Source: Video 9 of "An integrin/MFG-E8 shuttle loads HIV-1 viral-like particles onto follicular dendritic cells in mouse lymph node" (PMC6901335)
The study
The authors inject fluorescent, non-replicating HIV-1 virus-like particles (VLPs) into mice and follow them in lymph nodes, studying subcapsular sinus macrophages (SCSMs), follicular dendritic cells and B cells.

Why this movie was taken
To compare B cells whose receptor recognises the HIV-1 envelope protein gp120 (b12 heavy and light chain knock-in, "b12HL", red) with wild type B cells (blue). Both were transferred one day before injection of NL4.3-GFP VLPs (green). Intravital two-photon imaging of the inguinal lymph node began 3 h after VLP injection. SCSMs are not stained separately; green accumulations mark where they are. The file joins several clips at different fields and zooms, with on-screen titles; boxes and circles mark cells or contacts picked by the authors. "Follicle Top" labels the region in the first clip. Scale bar 10 µm in the first and last frames; printed clock is h:min:s and may restart between clips. Frame interval for this movie is not stated.

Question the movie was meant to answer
How do gp120-specific and wild type B cells move and behave around VLP-bearing SCSMs, and does this differ between them?

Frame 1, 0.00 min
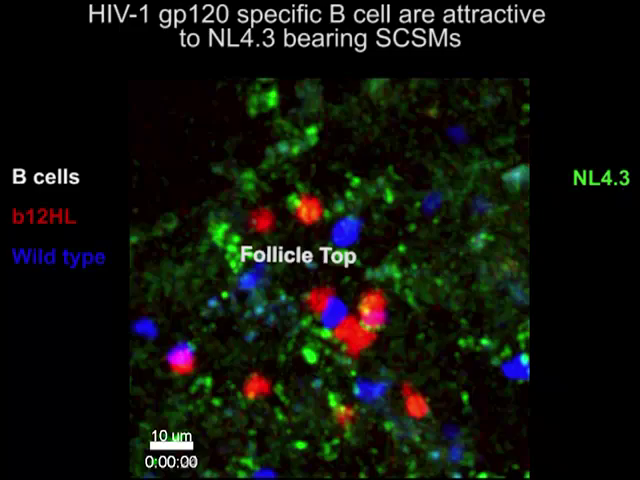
The top of a B cell follicle in a living lymph node is being filmed, where lymph-borne particles meet B cells. Subcapsular sinus macrophages (SCSMs) line the sinus floor and reach toward the follicle; in other studies they catch retroviral particles through CD169 and hold them at the surface. Naive B cells normally crawl past, sampling with their receptors. A cell that recognises the antigen can bind it, slow down and pull it off, whereas a non-specific cell usually moves on, sometimes carrying particles by complement receptors. With both B cell types sharing one tissue, the movie tests whether gp120 recognition changes this behaviour.

About 3 h after injection, NL4.3-GFP particles are already retained as puncta and irregular clusters, probably marking SCSM bodies and processes. Both B cell types are scattered among them, so wild type cells have access too. Several b12HL cells sit against VLP deposits, and some carry overlapping GFP signal, which could be captured particles or simply overlap in depth. A mixed group touches in mid-follicle, three or so b12HL cells with a wild type cell wedged between. Most cells are rounded, a few elongated, but one time point cannot separate lasting contact from passing encounters.

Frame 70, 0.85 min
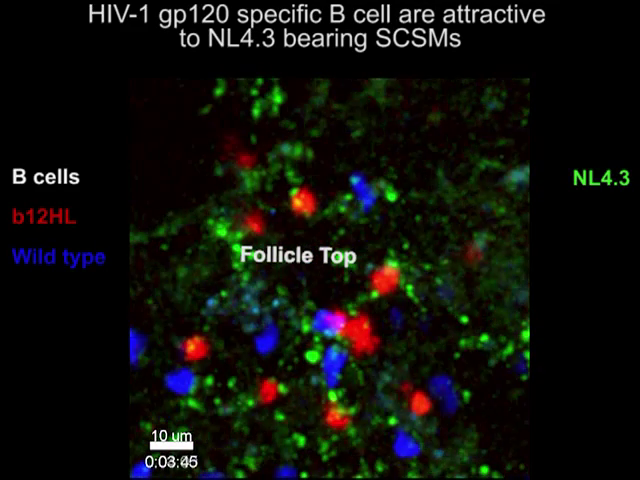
The gp120-specific cells are mostly holding position while several wild type cells keep crawling, as expected if antigen recognition slows migration. Over 3 min 45 s on the printed clock, at least five b12HL cells shift by less than a cell diameter, and the one in the upper follicle keeps GFP signal overlapping it throughout, which favours sustained VLP contact over a chance crossing. Wild type cells elongate and travel roughly 7–15 µm, and one passes beside a VLP-associated b12HL cell and moves on. Another slides off a b12HL cell it had overlapped. The two part in opposite directions, by about 6 and 4 µm, and GFP signal then comes to overlie the edge of the b12HL cell, so this pair shows separation rather than an anchored b12HL cell.

In other systems, receptor engagement triggers calcium signalling and integrin adhesion that brake B cells; that is probably happening here, though neither is measured. The split is not absolute. One b12HL cell leaves the mid-follicle group, moving about 7 µm, while the wedged wild type cell stays, perhaps hemmed in by its neighbours. The larger VLP deposits barely move, consistent with particles held on resident SCSMs.

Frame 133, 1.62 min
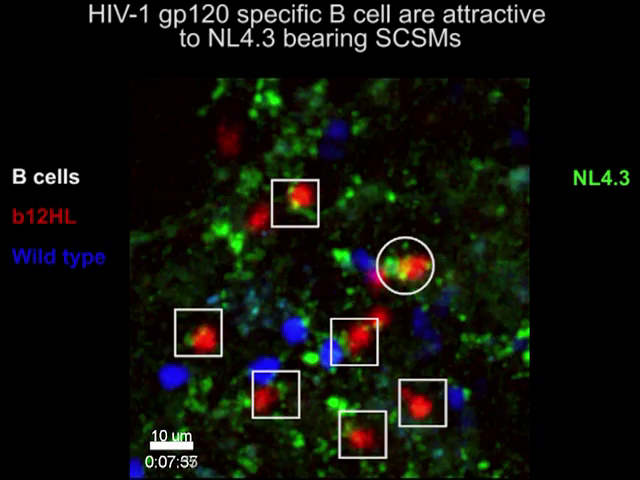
The gp120-specific cells are not simply stopping: most stay put near VLP deposits, while others make short moves between contacts. Over nearly 4 minutes, four of the boxed b12HL cells shift by only about 3 µm or less, although the lowest creeps roughly 7 µm. The circled cell gains strong overlapping GFP signal, then stretches and shifts about 5–6 µm. The signal travels with it and ends mostly on its trailing side, suggesting that it holds VLPs or is pulling on a macrophage process; overlap in depth remains possible.

The b12HL cluster opens into a chain as two cells advance toward the circled cell and one stays behind. Attraction is possible, but so is chance migration. Meanwhile, a wild type cell slips past the circled cell, covering about 14 µm in under 2 minutes, as a B cell crawling freely would. Other wild type cells also linger, one beside a boxed b12HL cell and a VLP deposit, so slowness alone does not prove antigen recognition.

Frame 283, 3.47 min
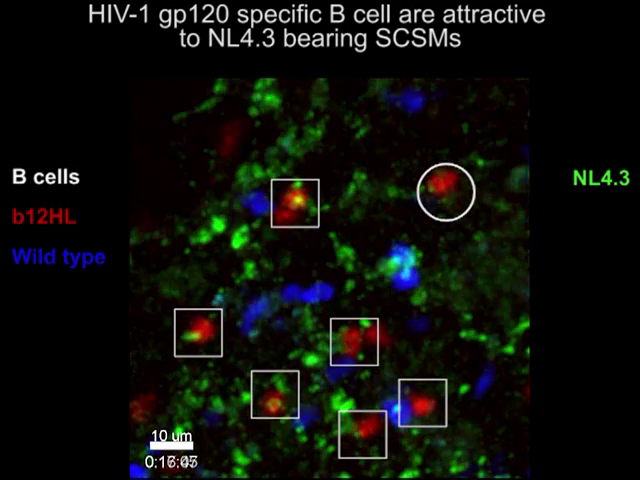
Stable contact is now the clearest difference. Over about 9 minutes, b12HL cells remain at all six boxed sites, mostly within a few micrometres of where they began, and the upper one keeps its overlapping GFP signal. The lower-left cell apparently drifts out and returns, ending with GFP over its centre, although a replacement cell cannot be excluded. Such confinement fits repeated receptor engagement with VLPs on SCSM processes, probably reinforced by integrin adhesion.

The circled cell soon separates from most of the GFP signal and migrates about 20 µm, so the earlier idea that it carried that signal away looks unlikely; most probably belonged to the macrophage or the b12HL cell behind it, which later leaves too.

One wild type cell passes the lower-left site, travelling roughly 15–20 µm. Another stays at the vacated deposit for over 4 minutes with overlapping GFP, perhaps through complement receptors, although depth overlap is possible. Lingering is therefore not exclusive to gp120-specific cells.

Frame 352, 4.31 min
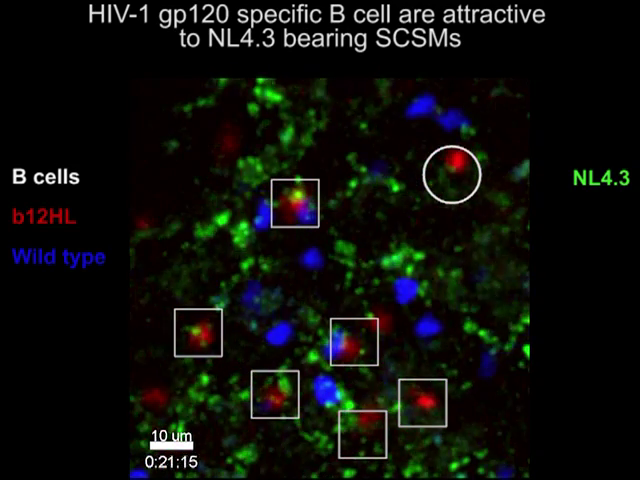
The gp120-specific cells remain anchored while wild type cells keep crossing the same VLP-bearing sites, so local crowding alone is unlikely to explain the b12HL confinement. Over roughly 4 minutes, b12HL cells stay at five of the six boxed sites. The lowest one dims and wanders to the edge of its site, perhaps going partly out of focus. The upper and left cells keep overlapping GFP signal, as expected if their receptors repeatedly engage gp120 on macrophage-held particles. At the central site, a wild type cell crosses the b12HL cell, travelling about 10–12 µm in 2 minutes without displacing it, probably at a slightly different depth.

Wild type cells also pause at VLPs, sometimes for long. One travels about 17 µm between boxed cells, slowing with GFP over it before leaving most of that signal at its rear. At the mid-follicle deposit, one wild type cell leaves within about a minute. The site stays occupied by wild type cells for more than 8 minutes in all, before the last shifts about 3 µm away and the GFP stays behind. That argues against complement-mediated capture there, but lasting contact is clearly not exclusive to gp120-specific cells.

The circled b12HL cell shifts only about 6 µm, away from large deposits, so slowing need not require visible VLP contact.

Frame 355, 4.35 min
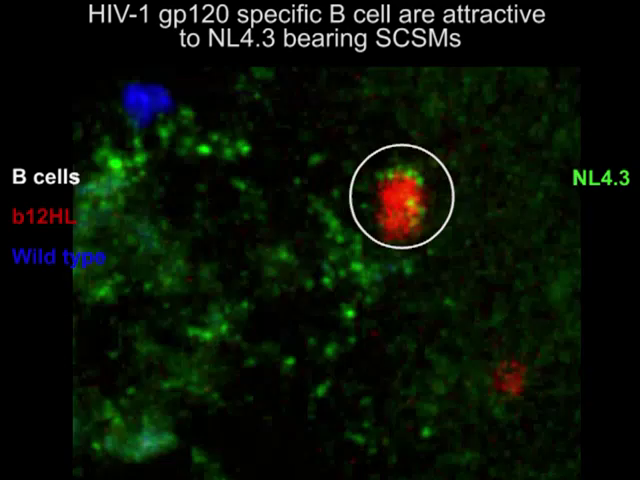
A gp120-specific B cell now appears to hold VLPs on its own surface. This is a new field at higher zoom, so the cell cannot be linked to any followed earlier, and the change is not movement. GFP puncta cap one end of the circled b12HL cell and run down one flank, some overlapping its body, while the larger deposits that probably mark SCSMs lie a short gap away. In other systems, B cells gather receptor-bound antigen into patches and pull it off the presenting membrane, so this cell may have captured VLPs. It could equally be touching a thin macrophage process, or overlapping one in depth; VLPs that travel with the cell would favour capture.

The wild type cell abuts a GFP-rich area without obvious puncta over it, and a fainter, probably deeper b12HL cell also shows none, so specificity alone does not guarantee a visible load. Such small puncta could have been missed at lower zoom, which weakens my earlier inference that the circled cell there slowed without VLP contact.

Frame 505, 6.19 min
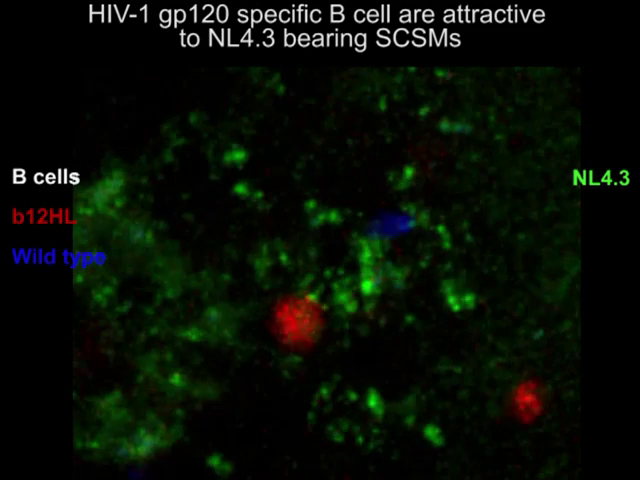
The gp120-specific cell homes in on a VLP deposit, contacts it, then crosses and lets go, so this encounter is transient rather than an arrest. It first stretches toward the deposit, probably an SCSM process, with puncta gathered at its rear. It rounds up at the edge, then GFP overlaps most of its body. It emerges on the far side, about three cell diameters from its start, making its largest step as it leaves. Receptor binding to gp120 probably favours such probing, but guidance by a macrophage signal cannot be separated from chance migration.

A rear punctum follows the cell during the approach, so limited capture is possible. But most GFP stays behind and only a little remains at its trailing edge, weakening my earlier suggestion of a substantial surface load. The deposit looks denser afterward; the cell may have dragged particles or macrophage membrane together, though focal depth could contribute.

The first wild type cell leaves the field, and another reaches the same deposit, so access is not gp120-specific.

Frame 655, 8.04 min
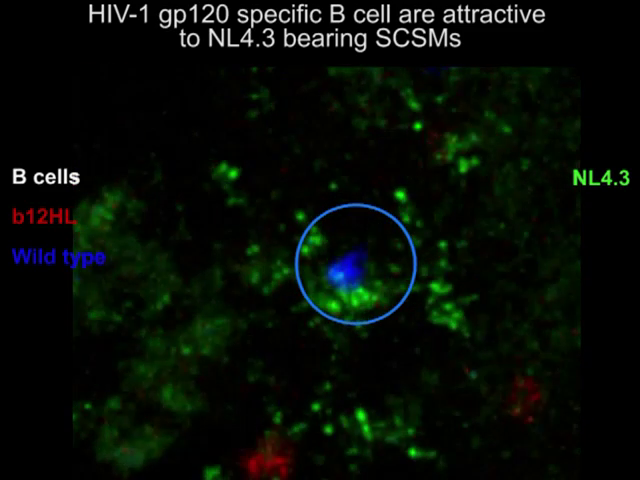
The wild type B cell, not the gp120-specific one, now holds the longer contact with the VLP deposit in this field. It starts stretched along the deposit's edge, slides about one cell diameter around it, rounds up and then stays. Its body keeps changing shape, so it is probably still probing rather than fully arrested. GFP overlaps its deposit-facing side through most of the interval, which could mean adhesion to an SCSM process or VLPs bound through complement receptors. Partial overlap in depth is also possible, and capture would show only if VLPs left with the cell.

The b12HL cell migrates two to three diameters away, slowing near smaller puncta. A second b12HL cell barely moves despite lying away from large deposits, so arrest and visible VLP contact do not match neatly.

The deposit keeps rearranging, from a streak to an arc beneath the wild type cell, after the b12HL cell has gone. Macrophage movement or focal drift therefore now seems as likely as the dragging I suggested earlier.

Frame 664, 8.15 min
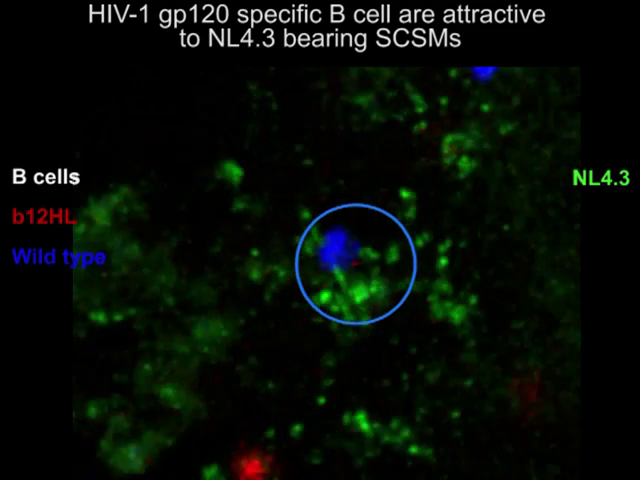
The wild type cell is now letting go of the VLP deposit, and it seems to leave most of the particles behind. Its body first stretches away from the deposit with GFP still over its trailing tip. It then rounds up about two-thirds of a cell diameter from where it started, with almost no GFP over it. This favours reversible adhesion or overlap in depth over the substantial VLP capture through complement receptors that I raised earlier.

A thin GFP-bearing strand still joins the cell's rear to the deposit. It could be a macrophage process or membrane tether drawn out as the cell crawls off, or a process that the cell had been covering. If it is a tether, release is not yet complete.

The nearer b12HL cell creeps about half a diameter, while the other dims in place, probably going out of focus. A further wild type cell enters at the field edge. The deposit changes shape again with no b12HL cell visibly touching it.

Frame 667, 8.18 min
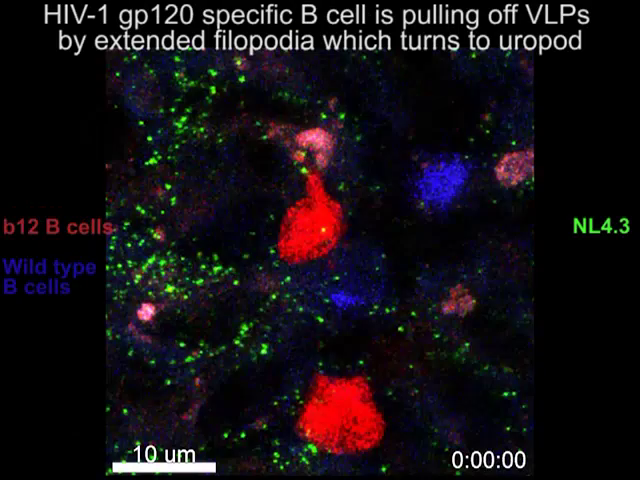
A gp120-specific B cell is reaching out of its rounded body with a tapered process about 3 µm long, which could be either a probing extension or a trailing uropod. This is a new field with the clock restarted, so the cell cannot be linked to earlier ones. The tip meets a body giving signal in several channels, probably an autofluorescent macrophage or one that has taken up labelled debris. A few NL4.3-GFP puncta sit at that junction, where B cell receptors could be binding gp120.

In other systems, B cells pull antigen from presenting membranes with actomyosin force, and a narrow process would concentrate that pull. The authors' title claims such extraction, but a single time point shows only contact. It would need puncta to leave with the process. One punctum overlies the cell body, either already captured or above or below it.

The second b12HL cell is broader, with puncta along its lower edge. The brighter wild type cell is rounded, without obvious particles.

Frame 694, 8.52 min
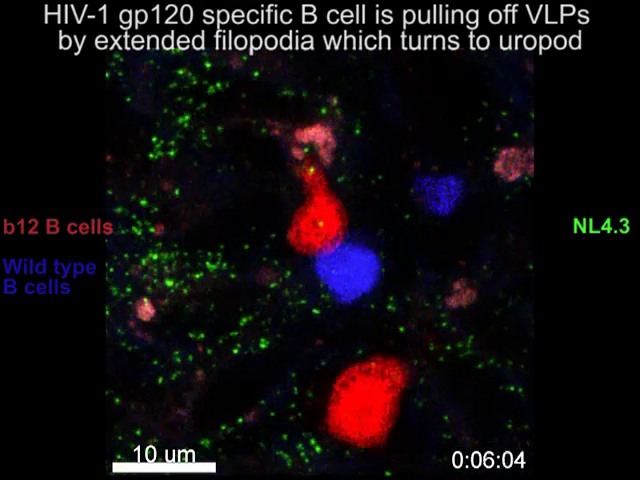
The gp120-specific cell keeps its process anchored for 6 minutes, so this is sustained adhesion rather than a passing probe. Its body sways by about 1 µm, but the process stays attached to the multichannel body and ends somewhat broader. A GFP punctum comes to overlie the process near its tip and remains there, as expected if receptors hold a VLP that is still tethered to the macrophage. Actomyosin may be pulling on it, but no particle has visibly moved toward the cell body, so extraction is not yet shown. The punctum over the body barely moves in the tissue as the cell sways around it, which makes its capture uncertain.

A wild type cell rises into focus, moves a few micrometres and presses against the b12HL body without dislodging it. Puncta briefly over this wild type cell are not carried along. The second b12HL cell extends a corner, then rounds up about 3 µm away, leaving the puncta at its lower edge behind, so specific cells also release.

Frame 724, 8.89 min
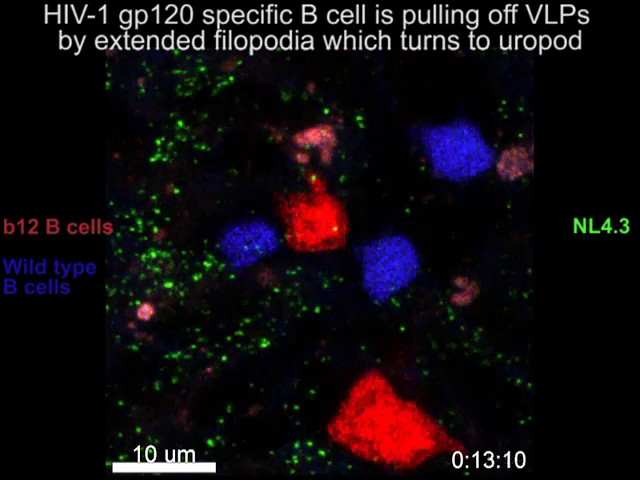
The gp120-specific cell's process is now narrowing and shortening, probably an early stage of letting go of the multichannel body. Over about 7 minutes a small gap opens at its tip, and the NL4.3-GFP punctum there lies about 1 µm closer to the cell body. This is the first hint of actomyosin pulling a receptor-bound VLP inward, although a shift that small could be process retraction or focal drift. The cell has not migrated off, so the process is not yet clearly a trailing uropod.

The punctum over the body shifts about 1.2 µm toward the cell's flank while distant VLPs hold position. This makes cell association somewhat more likely than I suggested, though not proven.

The adjoining wild type cell presses on for over 5 minutes, then separates by about 4 µm without visible particles. Another wild type cell rises into focus on the opposite side, perhaps having passed beneath the b12HL cell. The second b12HL cell stretches into a tapered shape away from its former VLP contact, suggesting renewed crawling.

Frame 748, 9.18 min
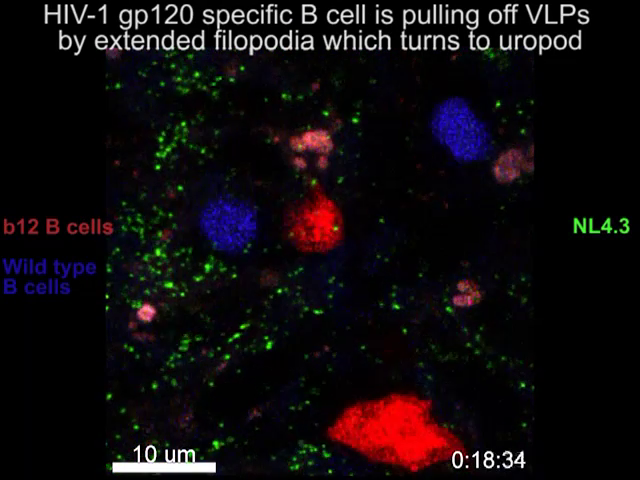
The gp120-specific cell is still moored by its process, and its body draws into a pear shape tapering toward the VLP-bearing site, as a B cell forming a uropod might. Over about 5 minutes it has not migrated, so the process is not yet a true trailing end. Near 16–17 min the tip briefly broadens sideways along the multichannel body, as if widening the contact, then draws back. The NL4.3-GFP punctum at the tip shifts by only about 0.5 µm, so the inward pull I suggested last time gains little support. Receptor-bound gp120 may still be tethered to the macrophage and resisting. By the end the process is shorter and its gap to the multichannel body wider, but the cell has also dimmed, so part of it may simply have left focus.

A dark void about 1 µm across appears in the body at about 16–17 min, with no GFP over it. It could be a vacuole or endocytic compartment, or a fold of the cell out of focus. The flank punctum stays with the body, but a stationary cell cannot test capture.

The wild type cells come and go: one drops out of focus in under 2 minutes, and another leaves a second multichannel body. The lower b12HL cell retracts its corner but barely advances, so my suggestion of renewed crawling was premature.

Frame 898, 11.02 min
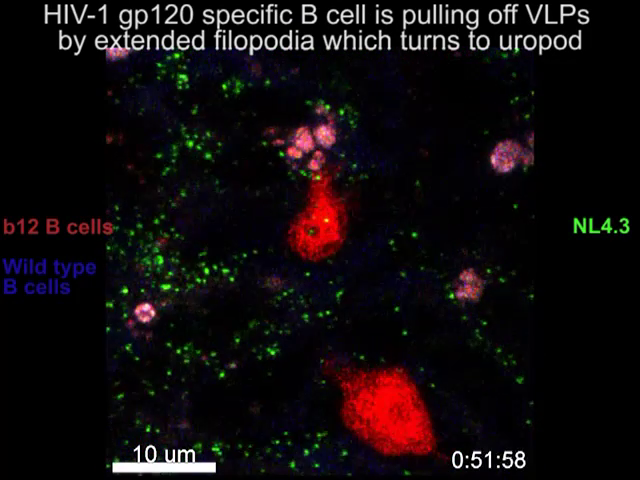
The gp120-specific cell stays anchored by its process for another 33 minutes, so my earlier reading of the process shortening as early letting go looks wrong. The process re-forms as a thick, roughly 3 µm neck that reaches the multichannel body again, while the cell body moves by less than about 1 µm. Receptor binding to gp120, probably backed by integrins, could sustain this contact. The NL4.3-GFP at the tip does not move steadily inward, so extraction there remains unproven, and without migration the neck is not yet a true uropod. From about 36 min, a dim patch of b12HL signal also lies beside the multichannel body, either a thin extension of this cell or part of another at a different depth.

The flank punctum stays with the body and ends about 1 µm further inside its outline, making cell association more likely. The dark void persists, and GFP signal over it becomes clear from about 45 min, perhaps a VLP in an endocytic vesicle, though overlap in depth is possible.

The two wild type cells disappear, one fading in place as if leaving focus, and a third appears only briefly. The lower b12HL cell draws out a tail, retracts it, then extends on the opposite side, so it repolarises with little net travel.

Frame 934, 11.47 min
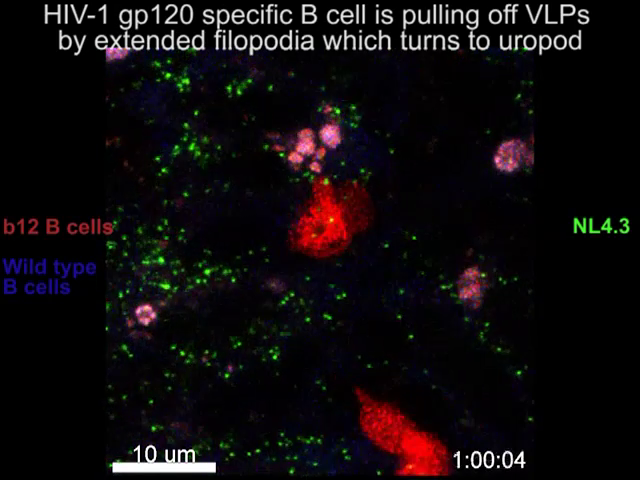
The lower gp120-specific cell finally polarises and crawls away, while the upper one stays moored. Over about 8 minutes, the lower cell draws its rear into a tapered tail that now behaves as a true uropod: the body advances, a side protrusion appears and is gone a minute later, and the tail tip then jumps forward, about 4 µm overall. Actomyosin contraction at the rear probably drives that late retraction. VLPs beside the tail stay behind, so no particle is visibly pulled off.

The upper cell's neck still reaches the VLP-bearing site, and its tip GFP shows no steady inward movement. Its body punctum and the void persist, which supports cell association, but internalisation remains unproven. A dimmer b12HL lobe gradually emerges on its flank, spreading toward puncta near the multichannel body. It could be a broad protrusion lying out of focus, extending the contact, or another b12HL cell passing at a different depth.

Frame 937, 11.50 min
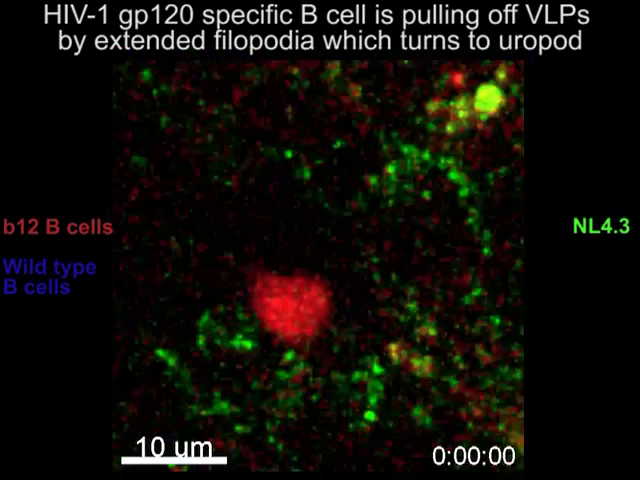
The moored gp120-specific cell never lets go before its clip ends. In its last 20 s, its neck still reaches the VLP-bearing site and its tip GFP stays put, so that hour shows durable adhesion, not clear extraction or conversion of the process into a uropod. The lower b12HL cell meanwhile pulls its tail in by another 2–3 µm, a fast step that fits actomyosin contraction at a true uropod.

The movie then restarts with a different b12HL cell, compact and about 7 µm across, with a slight corner. Faint, patchy b12HL signal extends a few micrometres from its underside among VLP puncta and may be a thin process already touching them, though one time point is too noisy to be sure. The cell lies within 1–3 µm of VLP clusters, with no clear puncta over its body, so it starts without a visible load and any particle that later moves with it would be informative. VLPs form curved strands, probably along SCSM processes, and a body bright in both channels may be autofluorescent or heavily loaded. No wild type cell is visible, so this field offers no direct comparison.

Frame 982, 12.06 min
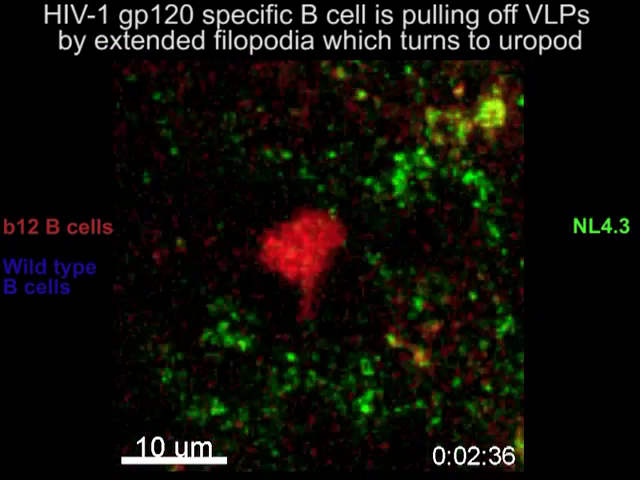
The gp120-specific cell crawls off, and its tail grows out of a thin rear process that already reached among VLPs, so a contacting process probably becomes the uropod here. Through the first minute, faint b12HL signal runs about 3–4 µm from the cell's underside to NL4.3-GFP puncta. The cell elongates and also sends a slender process about 2 µm forward, toward the far VLP strand, which merges into the front. The body then surges roughly 5 µm between 1:18 and 2:16 while the far end of the rear process stays near the VLPs, and the rear tapers into a tail nearly 4 µm long. Receptor-bound gp120, integrins or both could be the anchor, but neither is measured, and contact could partly be overlap in depth.

The tail tip then comes forward about 2 µm, likely by actomyosin contraction. The puncta it had reached stay put, so the cell lets go of them without visible extraction. A faint punctum meets the leading edge in the last 20 s. It could be newly bound by receptors or simply lie on the cell's path.

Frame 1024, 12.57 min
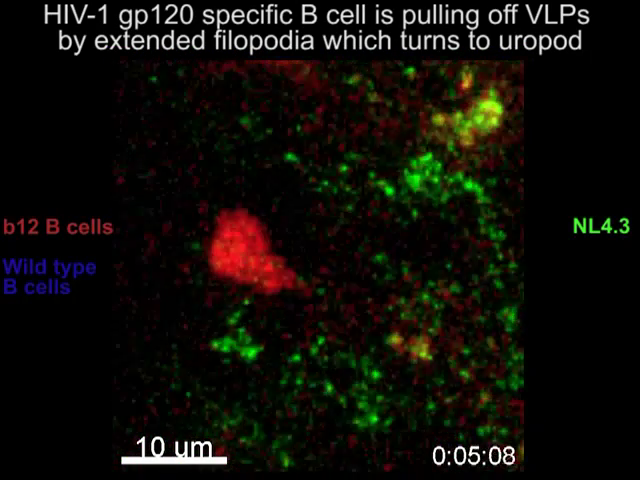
The gp120-specific cell turns, but it does not fully give up its tail. Between 2:36 and 3:29 the uropod thins to a faint thread, probably by rear actomyosin contraction, while the body spreads sideways and slips about 2 µm back toward the starting VLP cluster. The thread's tip stays about 3 µm outside the body and, from about 3:00, lies within about 1 µm of an NL4.3-GFP punctum. The thread looks broken near 3:30–3:40, so its continuity is not certain. From 4:10 the cell narrows again, and by 5:08 a tapered rear about 3 µm long runs into the thread, so this is probably the old uropod drawn out along a new axis. A rear held by receptor-bound VLPs or by integrins would explain that. Net displacement is about 6 µm, mostly in the first 75 s.

During the rounded phase the cell's lower edge comes close to the starting VLP cluster, so its receptors could be sampling gp120 there, but none of those puncta clearly travel with it. The punctum I noted at the leading edge is not retained, so binding there looks unlikely.

A dimmer, probably deeper or shallower b12HL cell passes through and leaves the field within about a minute.

